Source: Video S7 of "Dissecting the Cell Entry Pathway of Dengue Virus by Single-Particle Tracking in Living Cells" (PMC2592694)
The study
The authors follow single fluorescently labelled dengue virus particles (serotype 2, strain S1) in living BS-C-1 cells (African green monkey kidney) together with fluorescent markers of the endocytic pathway, to learn how the virus enters and travels inside the cell.

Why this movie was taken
It is one of several example trajectories used to examine how the endosomal markers around a virus particle change with time. Cells co-express Rab5-eCFP (early endosome marker, shown blue/cyan) and Rab7-eYFP (late endosome marker, recorded but not displayed here). Virus is labelled with the lipophilic dye DiD (red), which is largely quenched in the viral membrane and brightens if the viral membrane fuses. The white circle surrounds the particle of interest; the authors also add an arrow at one moment. Single panel, a small cropped field; only frames with DiD and CFP excited together are included. Playback is 10× real time; the exact frame interval and scale are not given.

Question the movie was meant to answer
How does the Rab5 signal near the circled virus particle behave over time, relative to the particle?

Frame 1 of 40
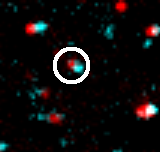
Dengue virus is carried into these kidney cells by endocytosis, and the movie asks how the Rab5 membrane around one virus behaves. Rab5 is a small GTPase that, in its GTP-bound form, sits on the cytosolic face of early endosomes and recruits the tethers and lipid kinase that drive their fusion. In other work, maturing endosomes lose Rab5 as they gain Rab7 and acidify; low pH then rearranges the dengue E protein so that the viral and endosomal membranes fuse. Fusion would dilute the quenched DiD and brighten it. Rab7 is not displayed, so a loss of Rab5 here could not by itself prove conversion to a late endosome.

At the start, the circled virus has a compact Rab5-positive structure against one side, overlapping it only partly. The virus is probably in, or docked beside, an early endosome, with Rab5 concentrated in one membrane domain, though two separate vesicles closer than the microscope resolves, or a small offset between channels, could look the same. Its DiD is weaker than that of several neighbours, which fits an unfused virus, although dye loading varies. Other virus particles also adjoin Rab5 structures, while one has none, so the viruses differ in their association with early endosomes.

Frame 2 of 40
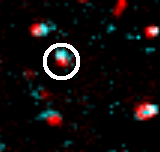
The circled virus and its Rab5 structure have travelled together, which supports the virus being inside, or tethered to, an early endosome. The pair has moved by only about one virus width, yet the two still touch. Rab5 has swung from one flank of the virus to another, so a fixed offset between channels cannot alone explain their separation. Probably the endosome turned as it moved, or its Rab5 domain shifted around the membrane; two linked vesicles remain possible. Microtubule motors could drive such a displacement, but one step cannot distinguish transport from random motion.

Rab5 remains strong beside the virus, so there is no sign yet that this endosome is losing its early identity. DiD looks about half as bright again, but a nearly stationary neighbour brightens by the same proportion in the same step, so focus or display is likelier than fusion. A neighbouring virus without clear Rab5 now appears drawn out, probably because it moved during the exposure.

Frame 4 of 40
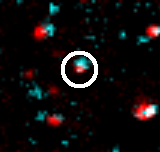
The circled virus is still moving with its Rab5-positive membrane, so its carrier probably remains an early endosome. It travels about one particle width in each step but turns by roughly a right angle between them, while most neighbouring viruses barely move, which excludes whole-cell or stage drift. A turn could reflect a switch between microtubules or opposing motors, or simply confined random motion; two steps cannot tell these apart.

Rab5 stays on the same general flank throughout, first spreading into an arc and then gathering back against the virus. It trails on the first step but not on the second, so the direction of travel does not simply set its position. Probably the endosome membrane is flexing or a tethered Rab5 vesicle is shifting. DiD shows no sustained rise, weakening the earlier hint of brightening and giving no evidence of fusion.

The drawn-out virus lacking clear Rab5 changed orientation and then left the field or focus, supporting rapid movement.

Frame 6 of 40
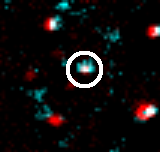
The circled virus has slowed and is now more closely enclosed by Rab5 membrane. It advances less than half its own width between frames and then almost stops, while Rab5 goes from lying on one flank to overlapping the virus and reaching around both sides. The overlap persists for two frames, which favours the virus sitting inside a Rab5-positive endosome over merely lying beside one. Probably the endosome rotated, so that its Rab5 domain now projects over the virus, or another Rab5 vesicle docked or fused; a Rab5 structure passing above or below would look similar. Rab5 shows no sustained loss and DiD no rise, so neither Rab5 shedding nor viral fusion is evident.

A brighter neighbouring virus does the reverse: it stays nearly still, then jumps more than its own width along with its Rab5 partner, overlapping it more afterward. A dim virus without clear Rab5 also jumps and then pauses, consistent with intermittent motor-driven transport of separate carriers.

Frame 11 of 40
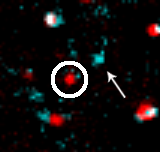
The circled virus now parts from most of its Rab5 membrane, probably because its endosome divided. Rab5 first thins beside it: over three steps the signal around the virus falls by more than half and draws from overlap to one flank. Then, in a single step, the virus moves about one and a half of its own widths one way, while a compact Rab5 structure lies about one width from the patch's last position, in the nearly opposite direction. The two end roughly three virus widths apart, with only faint specks of Rab5 beside the virus. That structure is probably the departing domain, and the authors' arrow shifts from the virus to it, but it looks brighter than the patch just before, so it could be a different endosome.

Rab5 simply dissociating into the cytosol would not leave a separate structure, so fission explains the last step better than gradual shedding. The thinning beforehand could be some Rab5 release, or the domain turning or leaving focus. Two vesicles that had been tethered and then let go would look the same. In other virus systems, Rab7-positive carriers detach from early endosomes, but Rab7 is not displayed here. DiD shows no abrupt rise, so membrane fusion is not evident.

A brighter neighbouring virus instead becomes more overlapped by Rab5, so the loss is local rather than cell-wide bleaching.

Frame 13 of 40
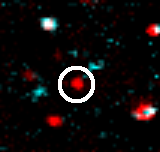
The circled virus stays free of most Rab5 membrane, so the separation was more than a one-frame flicker, but the two structures are not simply moving apart. The Rab5 structure drifts toward the virus and then pauses and stretches out, while the virus hardly moves at first and then steps nearly its own width obliquely toward it, narrowing the gap by roughly a quarter. A faint Rab5 speck persists on the side of the virus facing that structure. This could be leftover Rab5 on the virus's carrier, or a thin membrane link still joining the two, which would make the division incomplete; at this noise level neither is established. DiD shows at most a slight rise, not the jump expected from fusion.

A neighbouring virus also loses the Rab5 on its flank, first weakening and then disappearing, while a nearby Rab5 structure becomes more compact, perhaps by merging with it. Two other viruses keep strong Rab5, so each carrier changes on its own schedule.

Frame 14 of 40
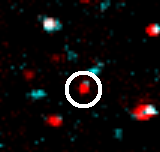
The circled virus's carrier probably still has a little Rab5. The faint speck beside the virus stays on the same flank as the virus moves a bit over half its own width, and it now touches and slightly overlaps it. Random background would be unlikely to keep that position, so this favours residual Rab5 on the carrier, although the signal is still close to noise.

The larger Rab5 structure stays separate but shifts toward the virus and becomes more compact, narrowing the gap by about a fifth. Because the virus steps mostly sideways, the structure's own movement accounts for much of this approach. A thin tether, transport along a shared track or chance could each explain it; no continuous Rab5 bridge is visible, and nothing has re-docked. DiD does not rise further, so the slight increase noted earlier was probably fluctuation rather than fusion.

Rab5 on the most heavily overlapped neighbouring virus shifts toward one flank without being lost.

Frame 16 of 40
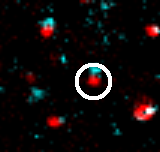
The circled virus has rejoined a Rab5-positive membrane, so its separation from early endosomal membrane was not a lasting exit. At first the virus barely moves while the Rab5 structure extends a faint protrusion toward it; then the virus moves about its own width and comes to rest against that structure, which shifts much less. The virus's carrier therefore made most of the final approach. A thin tether pulling back, motor transport along a shared track or a chance encounter could each explain this, and contact with slight overlap does not show that the membranes fused.

The faint Rab5 speck vanished before contact, which weakens my earlier case for residual Rab5 on the carrier. The earlier division, if real, may have been incomplete; transient tethering between separate endosomes now fits as well. DiD shows no sustained rise.

A neighbouring virus goes from extensive Rab5 overlap to side contact as it slips past its Rab5 domain, so such rearrangements are not unique to the circled virus.

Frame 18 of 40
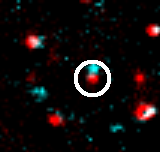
The circled virus holds its renewed contact with the Rab5 membrane, so this looks more like stable docking than a passing collision. Over two steps the virus drifts less than half its own width, and the Rab5 structure stays on the same flank, becoming more compact and brighter. Overlap is still limited to the shared edge. The carrier is probably tethered to an early endosome or continuous with it; nothing here shows that their membranes have fused. DiD does not rise, so viral fusion is still not evident.

A neighbouring virus makes a long step and then a shorter one, and its Rab5 spreads out behind it before drawing over the virus. That fits a flexible endosome being pulled along with its cargo.

A compact DiD particle without clear Rab5 newly appears near the large DiD- and Rab5-positive structure, with faint DiD between them. It may have left that structure, or entered from another focal plane.

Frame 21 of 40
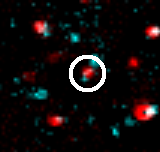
The circled virus and its Rab5 membrane now move as a unit, which strengthens the case that its carrier is tethered to, or continuous with, an early endosome. The virus barely moves for two steps while Rab5 spreads around its flank and then regathers. Then both shift in roughly the same direction by about half a virus width or slightly more. Chance contact would not readily produce that shared step.

The main Rab5 patch dims in the last frame, and a small Rab5 spot appears on the virus's opposite side. Rab5 may be redistributing around the carrier, or a small vesicle may have docked there. One frame cannot decide, and the drawn circle partly covers the main patch. DiD shows no sustained rise, so viral fusion is not evident.

The virus that appeared near the large DiD- and Rab5-positive structure takes a long step away, slows, then nearly stops, still without clear Rab5. It therefore travels as a separate carrier, although its origin remains uncertain.

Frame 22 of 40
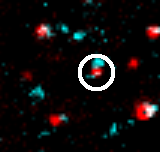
The circled virus's carrier keeps its Rab5 membrane while shifting along it, as expected for a flexible or loosely tethered early endosome. The virus moves about three-quarters of its own width, but the main Rab5 structure moves much less, so it swings partway around the virus while staying in contact. The two are therefore coupled less rigidly than the shared step in my last note suggested.

The main Rab5 structure is strong again, so its dimming was probably the drawn circle covering part of it rather than Rab5 loss. The small Rab5 spot on the opposite side persists, trailing the virus as a short streak, and weak Rab5 overlaps the virus itself. This favours Rab5 at more than one site on the carrier, although a small docked vesicle remains possible. DiD shows no jump, so viral fusion is not evident.

A neighbouring virus barely moves while its Rab5 slips from overlap to its edge, another local rearrangement.

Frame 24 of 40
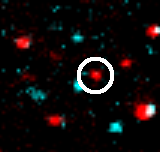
The circled virus separates from the main Rab5 membrane a second time, and now the Rab5 structure does most of the moving. It first appears on the opposite flank of the virus, still touching it, then in the next step lies roughly two virus widths away. The virus shifts less than half its own width each time. Probably a mobile early endosome swung around the virus's carrier and let go. Its identity across the swing is inferred, and a second endosome could have replaced the first.

This weakens my earlier reading of stable docking: repeated contact and release fits transient tethering better, although a stretched, unseen membrane link remains possible. A faint Rab5 speck between the two may be a remnant of such a link, or background. DiD does not jump, so viral fusion is not evident.

A neighbouring virus makes a long step and keeps only weak Rab5 overlap, while the large DiD- and Rab5-positive structure stays strongly labelled, so these losses are local.

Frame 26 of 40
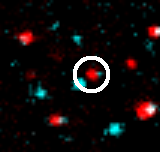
The circled virus is moving back toward the larger Rab5 structure without yet regaining contact, so this second separation may also be temporary. The virus first drifts about a third of its width away, then reverses by roughly two-thirds, while the Rab5 structure moves much less. The gap closes mainly through the virus's own carrier, as in the earlier reunion. A back-and-forth motor pull, an elastic tether or confined diffusion could each explain this.

The carrier itself probably bears a little Rab5 again: weak signal lines its flank facing away from the larger structure, then gathers into a small spot that touches the virus and follows it through the reversal. A small docked early endosome would look the same. The speck that lay between the two last time is gone, so it gives no support to a membrane link.

DiD rises modestly, but a nearby virus without Rab5 brightens too, so focus is likelier than fusion. Another neighbouring virus regains stronger Rab5 at its edge.

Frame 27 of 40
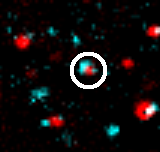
The circled virus regains contact with a strong Rab5 membrane, so the second separation was also brief. This time the early endosome makes the final approach. It shifts by more than a virus width and settles against the virus, curving around part of its edge with slight overlap, while the virus moves only about half of its width. Either partner can therefore close the gap, which fits repeated transient docking between mobile carriers. An elastic membrane link or the arrival of a different endosome remains possible, since the Rab5 structure made a large jump.

The small Rab5 spot stays on the virus's opposite flank, strengthening the case that the carrier has its own Rab5 domain or a small docked vesicle. DiD falls back, so the last modest rise was not fusion.

A neighbouring virus loses most Rab5 from one side as a compact Rab5 structure appears on the other, by rotation or partner exchange.

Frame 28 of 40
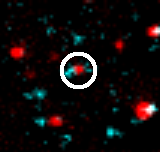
The circled virus and its Rab5 membrane travel together again, so the renewed contact is a mechanical coupling, at least for this step. The virus moves slightly more than its own width. The main Rab5 structure goes the same general way but farther, stretching from a compact patch into a thin, weaker strand that leads the virus and still touches it. Probably a motor pulls on the early endosome and draws the virus's carrier behind it, though the carrier could be moving on its own along the same track.

The small Rab5 signal stays on the virus's trailing flank, now as a short streak and a speck. Its persistence through a long step favours a Rab5 domain on the carrier or a firmly docked vesicle over background. The thinner main signal may reflect stretching or focus rather than Rab5 release, and DiD does not jump, so viral fusion is not evident.

The neighbouring virus without clear Rab5 moves farther in a different direction, while the large DiD- and Rab5-positive structure stays put, excluding stage drift.

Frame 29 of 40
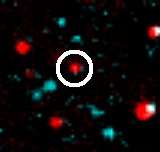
The circled virus parts from the main Rab5 membrane a third time, so the pull in my last note did not hold. The strand that led the virus is gone, and the nearest strong Rab5 structure lies between two and three virus widths away, while the virus advances less than half its own width. The strand may have snapped or let go and recoiled into that compact structure, which lies on the side toward which it was stretched. However, two Rab5 structures already stood nearby and could have shifted to give the pair seen now, so the strand could instead have lost its Rab5 or left focus.

A fainter Rab5 speck still touches the virus's trailing flank, which supports a little Rab5 on its carrier, though near noise. DiD does not jump, so viral fusion is not evident.

A neighbouring virus also loses its flanking Rab5 structure, while the large DiD- and Rab5-positive structure keeps its label, which argues against cell-wide Rab5 loss.

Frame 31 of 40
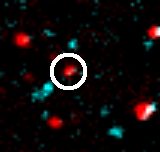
The circled virus stays apart from the main Rab5 membrane, so the third separation outlasts a single frame, but its carrier probably keeps a little Rab5 of its own. Weak Rab5 stays on the same trailing flank and shifts from touching the virus to partly overlapping it. That consistency strengthens the case for a small Rab5 domain or a firmly docked vesicle, though the signal remains near noise.

The virus creeps about a quarter of its width per step toward the strong Rab5 structures, which still lie roughly two virus widths away. Those two early endosomes draw together into one bright, elongated body with a faint extension toward the virus, then show as a compact lobe joined to a dimmer one. This fits docking or the start of Rab5-driven fusion between them, but they could simply overlap. The extension does not reach the virus and does not persist, so it is no proof of a tether. DiD shows no jump.

On the large DiD- and Rab5-positive structure, Rab5 spreads from a patch into a band without being lost.

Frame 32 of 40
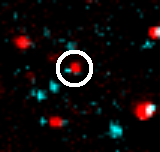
The circled virus stops creeping toward the strong Rab5 structures and steps about half its own width away, still carrying only a small amount of Rab5. That Rab5 is now a compact, brighter spot touching the opposite flank, the one facing the larger endosomes, while the weak signal that overlapped the virus on its former trailing flank has nearly gone. The carrier may have rotated, or a small Rab5 vesicle may have docked on the near side. The change of side weakens the case for one fixed Rab5 domain.

The two larger early endosomes now stand apart with a dark gap between them, so the joining I described last time was probably docking or overlap rather than completed fusion. The nearer one shifts in roughly the same direction as the virus, keeping their separation almost unchanged. A shared track or unseen link could do this, but so could coincidence. DiD looks more compact and at most slightly brighter, not the jump expected from viral fusion.

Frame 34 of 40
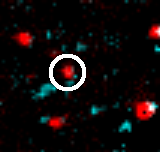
The circled virus turns back toward the larger early endosomes. It moves roughly half its width per step, and the gap shrinks by about a fifth, mainly through the virus's own movement. It still makes no clear contact, though the circle hides part of the nearer endosome's edge. This is again the to-and-fro expected from motor reversals, an elastic link or confined diffusion.

Rab5 on or beside the carrier stays small and changeable. It first overlaps both ends of the virus, then leaves the side facing the endosomes and appears as a spot on the opposite flank, with a weak patch just beyond. Small mobile Rab5 vesicles, or shifting domains on a turning carrier, fit this better than one fixed patch, and some of the signal may be noise.

The two larger endosomes reconnect through faint Rab5 and then form one elongated body. Their earlier joining came apart, so this could be renewed docking rather than fusion. DiD on the virus does not jump, leaving viral fusion not evident.

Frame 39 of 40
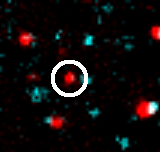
The circled virus and a nearby Rab5 vesicle meet only briefly, and the virus ends with no clear Rab5 vesicle touching it. The weak patch beyond the virus first gathers into a compact structure close beside it, linked to its edge only by faint signal, then pulls away to about two virus widths while the virus nearly stops. The virus then steps about three-quarters of its width and the gap narrows, but without contact. This vesicle moved independently, so at least some of the Rab5 I credited to the carrier was probably a separate small early endosome. A weak signal on the same flank lasts a few frames, then fades to a trace at the last step; it may have joined that vesicle, dispersed or been noise.

The two larger endosomes show as two lobes, break into weak pieces, gather into one bright body and then draw away from the virus as a compact, then ragged, body. That body loses about three-quarters of its Rab5 signal over the last two steps, so one partner may have left focus or Rab5 may have been released; fusion is not established. The virus below keeps Rab5 on its flank throughout, so separation is local. DiD does not jump, so viral fusion is still not evident, and with Rab7 hidden, low Rab5 does not establish a late endosome.

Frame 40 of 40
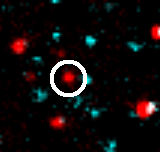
The circled virus ends the movie beside a small Rab5 vesicle but without clear contact. It moves only about a tenth of its width and the vesicle stays on the same side, still roughly two virus widths away, so the last approach stalled. Faint Rab5 lies between them, but it is near noise and the circle hides part of the vesicle, so it does not show a link. DiD looks slightly broader without jumping, so the movie ends with no evidence of viral fusion.

Overall, Rab5 membrane meets and leaves this virus repeatedly, which fits transient docking between mobile endosomes better than a single, simple loss of Rab5. The extensive overlap seen early never fully returned after the first separation, and later contacts were mostly along one edge. With Rab7 hidden, the carrier's final identity remains open.

The ragged Rab5 body stays weak and in one piece, which does not tell fusion from the loss of one partner from focus. The virus below loses Rab5 from one flank and keeps a weak patch on the other, so its association is also changeable, while the large DiD- and Rab5-positive structure keeps strong overlap.

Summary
Dengue virus enters by endocytosis and travels in membrane carriers that dock, fuse and divide. Rab5 marks early endosomes and drives their fusion. In other work, endosomes exchange Rab5 for Rab7 and acidify, and dengue fuses mainly in late endosomes (PMC3206597). Times are given as frames; if CFP was excited every 2 s, as YFP was in a companion movie, the 40 frames span about 80 s.

The circled virus begins beside Rab5 membrane (frames 1–4), then overlaps it as its movement slows (5–9). Rab5 around it falls by about 60% from frame 6 to 10, and by 11 a separate Rab5 structure lies about three virus widths away, where the authors place their arrow. This is probably fission of the carrier. They rejoin by 16, stay in edge contact through 23, part by 24, meet at 27, move together at 28 and separate at 29. Only small Rab5 signals touch the virus afterward, with a brief close approach by a vesicle at 35, and it ends without clear contact. The virus goes to and fro, ending little more than one width from its start. Transient docking after an initial division fits best; incomplete fission or partner exchange remains possible. DiD never jumps: a fusing virus in a companion movie brightens about twofold or more and stays bright. The circled virus is dimmer in frame 1 than later, but the neighbour below brightens alike, so focus or display is likelier than fusion.

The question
The Rab5 signal does not fall smoothly. It overlaps or contacts the virus through 10, is away in 11–15, returns in 16–23, is away in 24–26 and returns in 27–28. The first loss combines thinning with an abrupt separation, after which extensive overlap never fully returns. In frames 16–28 substantial Rab5 adjoins the virus in about seven frames of ten, against one background position in ten, so the later contacts are unlikely to be all chance. From 29 onward no strong Rab5 structure touches it, although weak signal stays above background in most frames. In a companion movie Rab5 instead fades around its virus over many frames, the gradual alternative.

The movie answers the question partly. Gain and loss of contact are clear, but endosome identity between frames is inferred. With Rab7 hidden, maturation cannot be judged.

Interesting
1. The carrier repeatedly meets and leaves Rab5 membranes, with either partner closing the gap. This could be an elastic membrane link or transient docking; elsewhere, Rab5 vesicles kiss and run on sorting endosomes (PMC9359993). I am confident of the repeated contacts, not the mechanism. Faster three-dimensional imaging with a membrane marker, microtubule disruption and correlative electron microscopy could separate these.

2. The large DiD-positive structure keeps its Rab5 patch mainly on the same flank, although that signal falls by about 40%. It may hold several viruses, or DiD spread by fusion, in an endosome with a lasting Rab5 domain. A fixed channel offset is unlikely to explain it all, since Rab5 centres almost exactly on a neighbouring virus at 12–15. The cause is a guess; super-resolution and blocking acidification would test it.

3. The virus beyond the circled one, initially flanked by Rab5, overlaps it strongly at 12–14, loses about two-thirds of it by 22 and has almost none by 29. Field-wide Rab5 falls by less than a fifth, so bleaching alone cannot explain this. Carriers may mature asynchronously or lose docked partners. I am confident of the loss, not its cause; Rab7 and pH imaging of the same particles could decide.

